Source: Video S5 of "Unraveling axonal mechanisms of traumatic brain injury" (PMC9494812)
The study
The authors grow human neurons (from H9-derived neural stem cells, about 40 days of maturation) in microfluidic chambers. A syringe pump draws medium through a channel crossing the axons at right angles, so the axons are stressed by fluid flow and filmed live, to study their immediate response to mechanical injury.

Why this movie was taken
It shows axon tracking with a cytosolic marker, alongside a similar movie with a membrane marker. Neurons express GFP (fills the cytoplasm; inverted grayscale, so dark means more signal). Software overlay: blue outlines mark segments scored as normal shaft, red outlines segments scored as swelling (at least 1.5 times the median axon width in that frame). Confocal, 1 frame per second; printed clock 0 to 299 s; scale bar 10 µm. Stated protocol: 30 s baseline flow (10 µL/min), 90 s injury flow (100 µL/min), then 150 s baseline flow; the frames do not label these stages, so their exact timing here is unsure.

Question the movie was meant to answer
Does the width of the axon change along its length before, during and after the flow, and if so when, where and for how long?

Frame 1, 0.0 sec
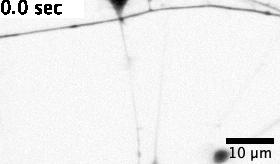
Human neurons are resting here with thin, continuous axons, before any visible response to fluid stress. An axon is a membrane tube about a micrometre or less across, held in shape by a spectrin-actin lattice under the membrane and a core of microtubules along which motors carry cargo. Free GFP fills the cytoplasm, so the signal reports local cytoplasmic volume: a wider stretch holds more GFP, though the signal cannot show the membrane or the microtubules themselves.

One strongly labelled axon crosses the field as a taut, nearly straight cable, already bearing a few slight thickenings, probably ordinary varicosities where organelles or cargo sit. A densely filled, tapering structure, perhaps a cell body or its process, meets it at a crossing or contact. Much fainter neurites run roughly perpendicular to it, being thinner, less GFP-rich or partly out of focus; one carries small beads and a short side spur.

The experiment will raise the drag on these axons roughly tenfold in flow rate and ask whether the shaft redistributes its cytoplasm into swellings, and whether it recovers. By protocol this should be baseline flow. No segment is outlined yet, so these existing thickenings are the reference against which new beads must be judged.

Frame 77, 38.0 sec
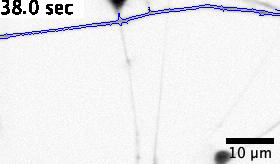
The axon keeps its calibre through this interval, while material inside it appears to keep moving. The thickening between the cell body-like structure and one end of the axon travels toward the crossing, covering roughly 5 µm in about 30 s. At nearly 0.2 µm/s this fits slow or intermittent motor-driven transport, perhaps of a mitochondrion or a cluster of organelles stretching the thin membrane tube as it passes. This revises the first note: that thickening is mobile, so it is not a fixed landmark. Its movement also suggests that the local microtubule track still works, although GFP does not identify the cargo.

Swelling calls come and go, mostly at the crossing, less often where a beaded neurite meets the axon, and briefly near the axon's other end. The outlines at both contacts include part of the other neurite, so they probably do not mark true swelling; the end calls last too briefly to count as one. By 38 s the axon has bowed about half a micrometre near the crossing and the faint neurites look sharper. Rising drag at flow onset could cause this, but focus may contribute. No sustained beading is visible.

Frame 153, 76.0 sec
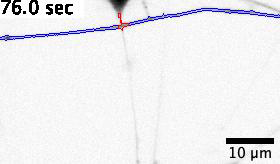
The axon is being pushed sideways and bends as a tethered cable, but its width holds. It creeps about 1 µm away from the cell body-like structure at the crossing, and only about 0.3 µm at one end of the view. This unevenness argues for real bending over stage drift alone, and strengthens drag as the cause of the earlier bow. A round body farther off stays put until about 63 s, then leaves the field in the same direction, as if flow had freed it. By protocol, injury flow should be on.

The slow creep suggests that adhesions and the axon's viscoelastic cytoskeleton are yielding gradually. Cargo nevertheless keeps moving: the mobile thickening reaches the crossing near 50 s, and on the other flank small thickenings travel toward the crossing from the opposite side at roughly 0.1 to 0.2 µm/s. Opposite directions are hard to explain by the axon sliding, so microtubule transport probably survives this load.

A small thickening near one end persists, scored as swelling only for a moment near 69 s. Calls at the crossing almost vanish from about 47 to 72 s, then return; their outline includes the contacting neurite, so they are weak evidence of beading.

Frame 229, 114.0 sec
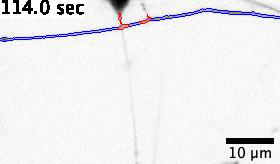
The axon is holding its deflected shape under what should still be injury flow, and its sideways creep has nearly stopped. It gives way by only about 0.3 µm more near the crossing, mostly before about 89 s, compared with about 1 µm there earlier. Drag is probably now balanced by axial tension and adhesions. The latest shift is similar or slightly larger at one end, so some could be stage drift.

The shaft does not bead, and its cargo still moves: on the flank beyond the second contact a thickening slides several micrometres toward the crossing at about 0.15 µm/s. The outline of the other flank narrows between about 87 and 105 s and then recovers; the faint neurites fade over the same period, so focus is likelier than real thinning. The thickening near one end shifts about 1 µm outward and is still scored normal.

The swelling call at the crossing flickers on and off, and another comes and goes where a beaded neurite meets the axon. Both include the contacting process, so slight local widening is possible but unproven. In cultured hippocampal axons, varicosities from fluid puffing start mostly on smooth shaft, within about 5 s (PMC7886671); none appears on free shaft here.

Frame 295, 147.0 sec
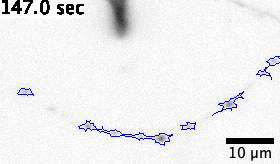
The axon's anchorage fails and its cytoplasm gathers into beads within about a second. Creep resumes near 120 s and quickens after 130 s; the shaft bows between attachments while the crossing still restrains it at 136 s. From about 139 s it slips at the crossing, the beaded neurite's contact and the bend on the other flank. By 141.5 s it has come away from the thick process, leaving only that process's own thin neurite behind, and has swept about 10 µm downstream, with some 12 µm more by 147 s. The earlier force balance was therefore temporary. Such speed suggests strong flow is acting beyond the nominal 120 s stop.

The shaft keeps its calibre until 141.0 s; at 141.5 s beads appear along free shaft, and by 142 s they line much of both flanks, later separated by faint links or gaps. Such speed fits tension-driven pearling, with cytoplasm squeezed from narrowing stretches, better than slow pile-up of cargo. The actin-spectrin lattice normally buffers stretch (PMC7190353), so it may have yielded. Defocus may hide connections, so severing is unproven. Only one or two beads at a time are scored as swelling, probably because beads raise the median width.

The thick process extends about 4.5 µm downstream, consistent with drag, though it blurs.

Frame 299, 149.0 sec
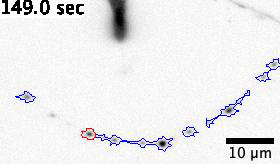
The beaded axon is settling into a new tethered arc, with its cytoplasm still held in the same beads. It moves only about 1 to 1.5 µm further downstream in 2 s, well below the roughly 2 µm/s average just before, so tension in its remaining attachments is probably coming back into balance with drag. The tip of the cell body-like structure shifts by about 1 µm too, so some of this may be shared drift.

The beads keep their order and nearly their spacing, without visibly merging or migrating. They also travel together across the faint gaps, which favours thin, GFP-poor links over separate fragments, though continuity remains unproven. The beads become compact and GFP-dense, but the cell body-like structure and a distant neurite sharpen as well, so much of this is returning focus rather than new filling.

Swelling calls jump between beads and at times vanish, showing that the score sits near its threshold; beading is more widespread than those calls suggest. No recovery toward a uniform shaft is visible yet.

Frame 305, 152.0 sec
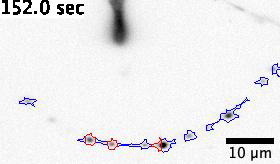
The axon is still beaded, but its beads have begun to slide slightly along the shaft, which corrects the earlier reading that they stay fixed. Two small beads in the lowest part of the arc move steadily apart, lengthening the link between them from about 5.9 to 6.8 µm as each shifts toward a brighter neighbour. This could be early coarsening, in which tension and pressure differences push cytoplasm toward larger beads, or uneven stretching of a weak link. No beads merge.

The outline of that link breaks near 151 s and rejoins by 152 s, so such gaps can reflect GFP falling below detection and need not mean severing.

The arc's flanks settle about 1 µm downstream, but its brightest, lowest bead moves only about 0.4 µm, so the curve flattens there as the load probably redistributes. The cell body-like structure's tip also shifts about 1 µm, leaving some shared drift possible. Swelling calls still flicker; the shaft shows no recovery.

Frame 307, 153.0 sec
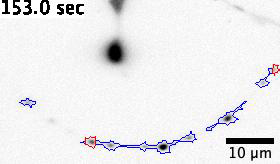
The densely filled process upstream of the axon now necks abruptly, and its cytoplasm leaves as a drop. At 152.5 s it is still a continuous club, with GFP denser toward its tip, stretched about 7 µm downstream since 120 s. Just beyond it sits a faint varicosity, carried by the thin neurite that has continued from this process since the start. By 153 s a rounded drop of about 4 by 5 µm sits some 6 µm below a tapered stub, joined by a faint thread, its leading edge almost 4 µm further on and reaching the varicosity.

The stub ends where the process ended before release, and the thread lies on the line of the neurite. Drag has therefore probably pushed a bolus of cytoplasm into or along the thin neurite, leaving the thread as neurite shaft; a separate body pulled off the process is possible. The drop looks too small for most somata, so the "cell body-like structure" is probably a thick process, at least in this part.

The axon settles only about 0.2 to 0.5 µm further and stays beaded. Its stretched link holds at about 6.8 µm, so steady coarsening is not supported. The new drop is not scored, so the software misses this large shape change.

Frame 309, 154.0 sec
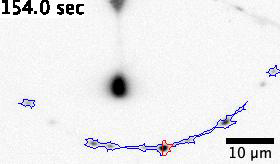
The drop is being driven downstream along the line of the thin neurite, leaving a long, nearly empty thread behind. It travels about 7 µm in this second, roughly 5 µm in the first half and 2 µm in the second, while the stub upstream barely shifts. A free drop should keep moving with the flow, so this braking suggests it is still held, either squeezing along inside the neurite or dragging on it. By 153.5 s it covers the neurite's varicosity.

The thread more than doubles, from about 6 to 13 µm, with almost no GFP in it. Because the neurite already ran here before the drop arrived, the thread is probably its drained or stretched shaft; a freshly drawn membrane tube would look similar. The drop keeps its size and dense GFP, giving no sign of a large leak.

The axon stays beaded. Its lowest stretch settles only about 0.3 µm, but two beads at one side close from about 4.2 to 3.5 µm, and the links higher on both flanks lengthen slightly, suggesting uneven stretching. The outline now joins the central beads without a break, further support for continuity there.

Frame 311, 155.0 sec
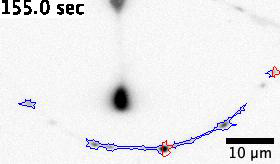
The drop is still being held back as flow drives it, and its own shape now shows the pull. It moves about 1.5 µm downstream in the first half-second and just over 1 µm in the second, against about 5 and then 2 µm in the previous two. The rounded drop becomes a teardrop tapering upstream, as expected if the neurite resists at the trailing side while drag acts on the whole body. The thread behind it lengthens to about 16 µm and stays faint. Greater resistance along the neurite could slow the drop, but falling flow would do so too. It does not recoil, and it keeps its dense GFP.

On one flank of the axon, a large bead slides toward the arc's low point: its inner link shortens by about 0.8 µm as its outer link lengthens by about 0.6 µm. Local slackening or cytoplasm moving inward could explain this. The two close beads on the other side approach slightly, to about 3.2 µm, without merging. A small bead beside the central one flattens into its link, perhaps draining into neighbours, though focus may contribute. The main beads persist.

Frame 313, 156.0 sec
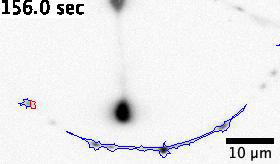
The drop moves past the neurite's old varicosity without sweeping it away. From 155.5 s a faint smear of GFP emerges on the thread just behind the drop, close to where the varicosity lay before it was covered. The neurite there therefore outlasts the drop's passage. The drop could be a bolus that squeezed through and left some cytoplasm behind, or a body riding along the outside; GFP cannot separate these. It advances about 1 µm in the first half-second and nearly 2 µm in the second, while the stub stays put and the thread lengthens to about 19 µm, so flow is still pulling. It keeps its teardrop shape and dense GFP, with no sign of major leakage, and now lies about 5 µm from the axon instead of 8.

The axon sags only about 0.3 µm and remains beaded. Its two close beads hold at about 3.2 µm, so their approach has paused. The outline now follows the thin link several micrometres past them, further support for continuity there. The main beads are now all scored normal, apart from part of a flank bead, though still present, so the lost calls are not recovery.

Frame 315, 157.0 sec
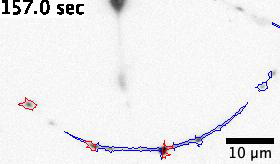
The axon is now moving a bead of cytoplasm rapidly along its own shaft. The large flank bead slides toward the arc's low point, about 3 µm in each half-second, cutting its distance from the central bead from about 13 to 7.5 µm. The central and outermost beads hardly move, so the bead travels relative to the shaft. About 6 µm/s is too fast for usual motor transport; drag along the sloping tube, or pressure squeezing cytoplasm inward, is more likely. This extends the slide seen by 155 s and supports continuity on that flank. The sliding bead is scored normal although it remains a bulge.

The drop is lost from the thin neurite: it advances about 1.5 µm in the first half-second, then disappears. Leaving the field would need over 8 µm in half a second, faster than any step it made while held, so it probably broke free and washed away; bursting or defocus is possible. The neurite remains. Its varicosity is uncovered as an elongated, GFP-filled swelling about 3.5 µm downstream of its place before the axon's release, with a smaller spot beyond it. The drop's passage probably stretched the neurite, but no break is visible.

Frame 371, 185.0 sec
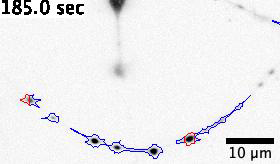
The axon relaxes slightly but stays beaded, suggesting that flow has dropped and that the beads outlast peak drag. At 159.5 s, within half a second, several beads and small bulges along the low arc darken together and detected GFP there nearly doubles, while the stub and the neurite's varicosity barely change. Redistribution cannot add GFP, so this stretch probably came into focus as load eased; some earlier fading of beads was then focal. The secondary bead on the flank the fast bead vacated comes into view at that moment, then partly flattens.

After about 166 s one flank creeps roughly 1 µm back upstream, while the lowest point barely moves. The fast bead stops about 6 µm from the central bead and they never merge. The central bead then slides about 2 µm the other way, lengthening the link to over 7.5 µm. This near 0.1 µm/s drift fits a slow pressure-driven shift of cytoplasm, although uneven shortening of links could contribute. That link falls below detection from 175.5 s; severing remains unproven.

The varicosity springs back about 2 µm by 165 s, rounds up and brightens, while the thin neurite continues faintly beyond it: elastic recoil of an intact neurite, perhaps keeping cytoplasm from the drop.

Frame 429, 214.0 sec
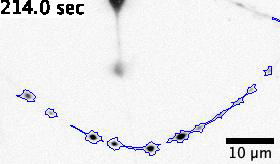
The axon keeps relaxing but does not regain a uniform shaft, so its beads outlast the load that formed them. The arc creeps gradually upstream, by about 0.6 µm at its low point and about 1 µm on both flanks, while the varicosity on the thin neurite stays nearly still. That argues against simple drift and fits slow elastic recoil of the tether-like shaft as drag falls.

One link shortens selectively. The formerly fast bead edges toward the central bead, from about 7.8 to 6.8 µm, mostly after 200 s, partly reversing the earlier separation. The links among the three beads on the other side barely change, and the link behind the moving bead lengthens by about 0.6 µm, so slow inward sliding is likelier than uniform contraction.

The outline bridges the link suspected of severing at 199.5 to 209 s, favouring a thin, continuous tube. Small bulges every 4 to 5 µm on that flank resemble pearling, though sharper focus may reveal them. None is scored as swelling at 214 s, which does not mean recovery.

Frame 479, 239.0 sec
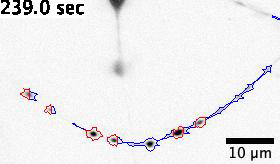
The axon slowly pulls back as load falls, yet its cytoplasm stays in beads, roughly two minutes after nominal injury flow ended. The low point creeps about 1 µm upstream while the varicosity on the thin neurite stays put, so elastic tension in the tethered shaft is probably straightening the arc.

Recovery is not smooth. At 235 s the low point jumps about 1.1 µm downstream within half a second and the flank beads shift inward; by the next half-second it has recovered most of this, and the rest goes by 239 s. With the varicosity still, this suggests a brief drag pulse or momentary slackening of an attachment, and the near-instant rebound shows that the beaded shaft remains mechanically connected and elastic.

The formerly fast bead keeps its distance from the central bead until about 230 s, then closes slightly, to about 6.3 µm. The link behind it lengthens from about 4.3 to 5.1 µm, mostly by 222 s. The bead beyond that link becomes denser in GFP, perhaps gaining cytoplasm, although focus may contribute. Returning swelling calls mark persistence, not new beading; no beads merge.

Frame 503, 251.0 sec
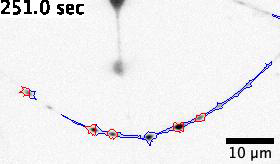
The axon's low stretch rises upstream in one quick step and then continues slowly, as if an attachment had slipped and the arc is seeking a new balance between elastic tension and residual drag. Of the roughly 1.4 µm rise at its low point, about 1 µm comes between 239 and 241 s. The central bead and the nearest bead on the other side move together, while their outer neighbours move only about 0.2 to 0.4 µm. The step is therefore local, around where the thin neurite crosses the arc; release of a contact there is a guess. The far flank bead and the neurite's varicosity move little, so drift explains little of this.

Its cytoplasm barely redistributes. The formerly fast bead stays about 6.4 µm from the central bead, and the link behind it holds at 5.1 µm, so its slow inward slide has paused. The two close beads on the other side draw together by only about 0.4 µm, and their link is outlined again, supporting continuity.

The central bead's outline often keeps a short downstream point, possibly a faint membrane tag, though GFP cannot show membrane. One minor bulge on the relaxing flank smooths out, but the main beads persist: relief of tension has not restored the shaft's calibre.

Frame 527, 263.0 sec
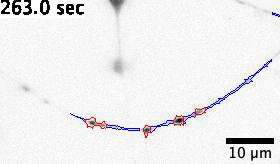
The axon is still straightening, and one of its beads now begins to empty into its neighbourhood, the clearest sign yet of coarsening. The smaller of the two close beads flattens into the link near 259 s, then lies nearer its larger, denser neighbour by 261 s, their separation falling from about 4.1 to 2.6 µm. It shrinks and pales, so cytoplasm is probably draining into the neighbour or the adjacent link, as pressure in a narrower tube would favour. Fading focus contributes, because the far flank bead and the thin neurite's varicosity also dim. The two beads have not merged, so their number has not fallen.

The low point rises about 1.5 µm, faster after 257 s, while the varicosity shifts only about 0.3 µm; the near-balance suggested at 251 s was only a pause. The formerly fast bead's link to the central bead lengthens to about 7 µm, so its inward slide has reversed. The central bead's link toward the shrinking bead lengthens to about 9 µm and loses its outline beside the central bead, which may be low GFP rather than severing. The shaft has not recovered.

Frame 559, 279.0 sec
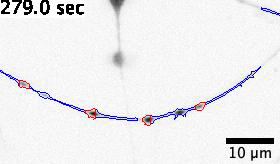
The axon has coarsened: its smaller close bead has been absorbed, so the bead count in the arc falls by one. The small bead is still a shoulder at 265.5 s, but from 268.5 s only the larger bead remains. At 279 s sharper focus still shows no second bulge, making defocus alone an unlikely explanation. Higher pressure in the narrower bulge probably drove cytoplasm into its neighbour. The other main beads keep their spacing within about 0.3 µm.

The arc also keeps relaxing, its low point rising about 2 µm, mostly by 276.5 s. The varicosity on the thin neurite now retracts about 1.6 µm while the stub stays put, so both structures are probably recoiling as drag falls, although the far flank's 0.9 µm shift leaves room for some drift.

The neurite beyond the varicosity sharpens and is seen crossing the axon, as it did before the injury and faintly since, so it has kept its continuity. On the axon's far flank the outline now joins beads that had stood apart, again favouring thin links over breaks. Several beads persist, so the shaft has not recovered.

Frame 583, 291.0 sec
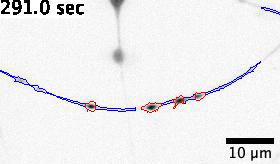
The axon keeps recoiling, and the central bead changes from a round drop into a spindle. It rises about 2.6 µm, mostly between 281 and 289 s, against only about 0.6 µm for the thin neurite's varicosity and almost none for the stub, so drift explains little. Its side of the arc rises more than the other, as uneven attachments or tension would allow.

Between 285 and 287 s the bead's outline lengthens along the shaft from about 2.3 to 4 µm, and the bead moves closer to the formerly fast bead, from about 6.7 to 6.1 µm. Falling tension may let cytoplasm spread into the adjoining link; changing focus could exaggerate this, but the new shape persists. The opposite link lengthens by about 1 µm and still goes undetected beside the bead, probably thin.

On the far flank, a small pale bulge slides about 1 µm closer to its outer neighbour, possibly early coarsening, and by 290 s both have flattened into pale spindles without merging. The main beads nearer the low point remain. The thin neurite stays visible beyond its varicosity and across the axon.

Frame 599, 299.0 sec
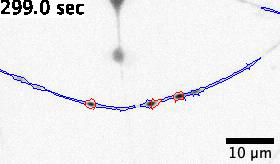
The axon is still pulling back, and a second bead now loses its shape. The bead just outside the formerly fast bead stays compact until about 296.5 s, then by 297.5 s flattens into a pale, elongated bulge. It lies about 3.6 µm from its denser neighbour, against 4.3 µm before. That neighbour stays dense, so defocus alone is unlikely. Its cytoplasm is probably spreading into the link or draining toward the larger bead, as before the earlier merger, but no merger is visible.

The arc rises gradually, by about 0.7 µm on this side and 0.3 µm on the other, while the varicosity on the thin neurite barely moves. The central bead remains spindle-shaped, and a trace of GFP spans the gap beside it, favouring continuity. The neurite still runs on beyond its varicosity and across the axon, though faintly in single moments, so it has survived the drop's passage.

Beading outlasts its onset by over 150 s; relaxation reshapes individual beads without restoring uniform calibre before recording ends.

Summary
Adhesions and the cytoskeleton anchor the axon and keep its calibre; GFP reports where its cytoplasm lies. Until 141 s the free shaft stayed nearly uniform while small thickenings travelled along it toward the crossing from both sides at 0.1 to 0.2 µm/s, so transport probably continued. It bowed 1 to 2 µm by about 90 s, probably under drag, then crept faster from about 120 s. Between 139 and 141.5 s it released from its contacts, swept more than 20 µm downstream by 147 s, and within about a second of release its cytoplasm gathered into beads, a pattern resembling tension-driven pearling. A GFP-dense drop left the thick process upstream, ran along the process's thin neurite past a varicosity (153 to 156.5 s) and was lost; the neurite survived. At 157 s one bead slid along the axon at about 6 µm/s. From about 166 s the arc crept back, recovering about 10 µm by 299 s, as expected if drag was falling. Beads then coarsened: one merged into its neighbour by 268.5 s, and others elongated or flattened. By 299 s thin shaft linked most beads again, but at least three dense beads remained.

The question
Yes: axon width changed along its length, but this movie answers only partly. Before release the free shaft showed no sustained swelling (0 to 141 s); most calls lay at neurite contacts and flickered. Beads appeared along much of the visible arc at 141.5 to 142 s and were clear at 149 s. Many lasted through 239 s, and several to 299 s, over 150 s after onset, with partial smoothing between them. In hippocampal axons, half recovery from puff-induced varicosities takes over 20 min (PMC7886671), so this recording may be too short to show it. Onset follows the nominal end of injury flow at 120 s, yet the fast sweep suggests strong flow was acting. In the companion membrane-marker movie the sweep also starts late, near 65 to 70 s rather than 30 s, so the clock does not securely give the flow stage and "during" and "after" cannot be separated. Swelling calls missed large beads, probably because beads raised the frame's median width, and focus varied. This is also one axon.

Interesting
1. Beading followed loss of anchorage, not the first bending, and took a second or less. Adhesion failure may suddenly stretch the shaft past a tension threshold. The sequence is clear; the cause is moderately likely. Test by varying adhesion strength, or by pulling axons with a micropipette without flow, while imaging tubulin and spectrin.

2. Beads slid and one was absorbed, so cytoplasm can probably still pass through thin links. Microtubules might be broken or displaced there, but GFP cannot show this. Continuity is likely; the cytoskeletal state is a guess. Test with photoactivatable GFP in single beads, live microtubule labels, and taxol or blebbistatin treatment.

3. A thin neurite outlived the passage of a drop several times its width. Its varicosity, present from the start, was carried about 3.5 µm downstream, reappeared behind the drop, sprang back and became brighter. Survival is well supported; whether the drop squeezed through the neurite or rode outside it is unknown, and focus may explain the brightening. Test with a membrane dye, calcium imaging and a membrane-impermeant dye during flow.

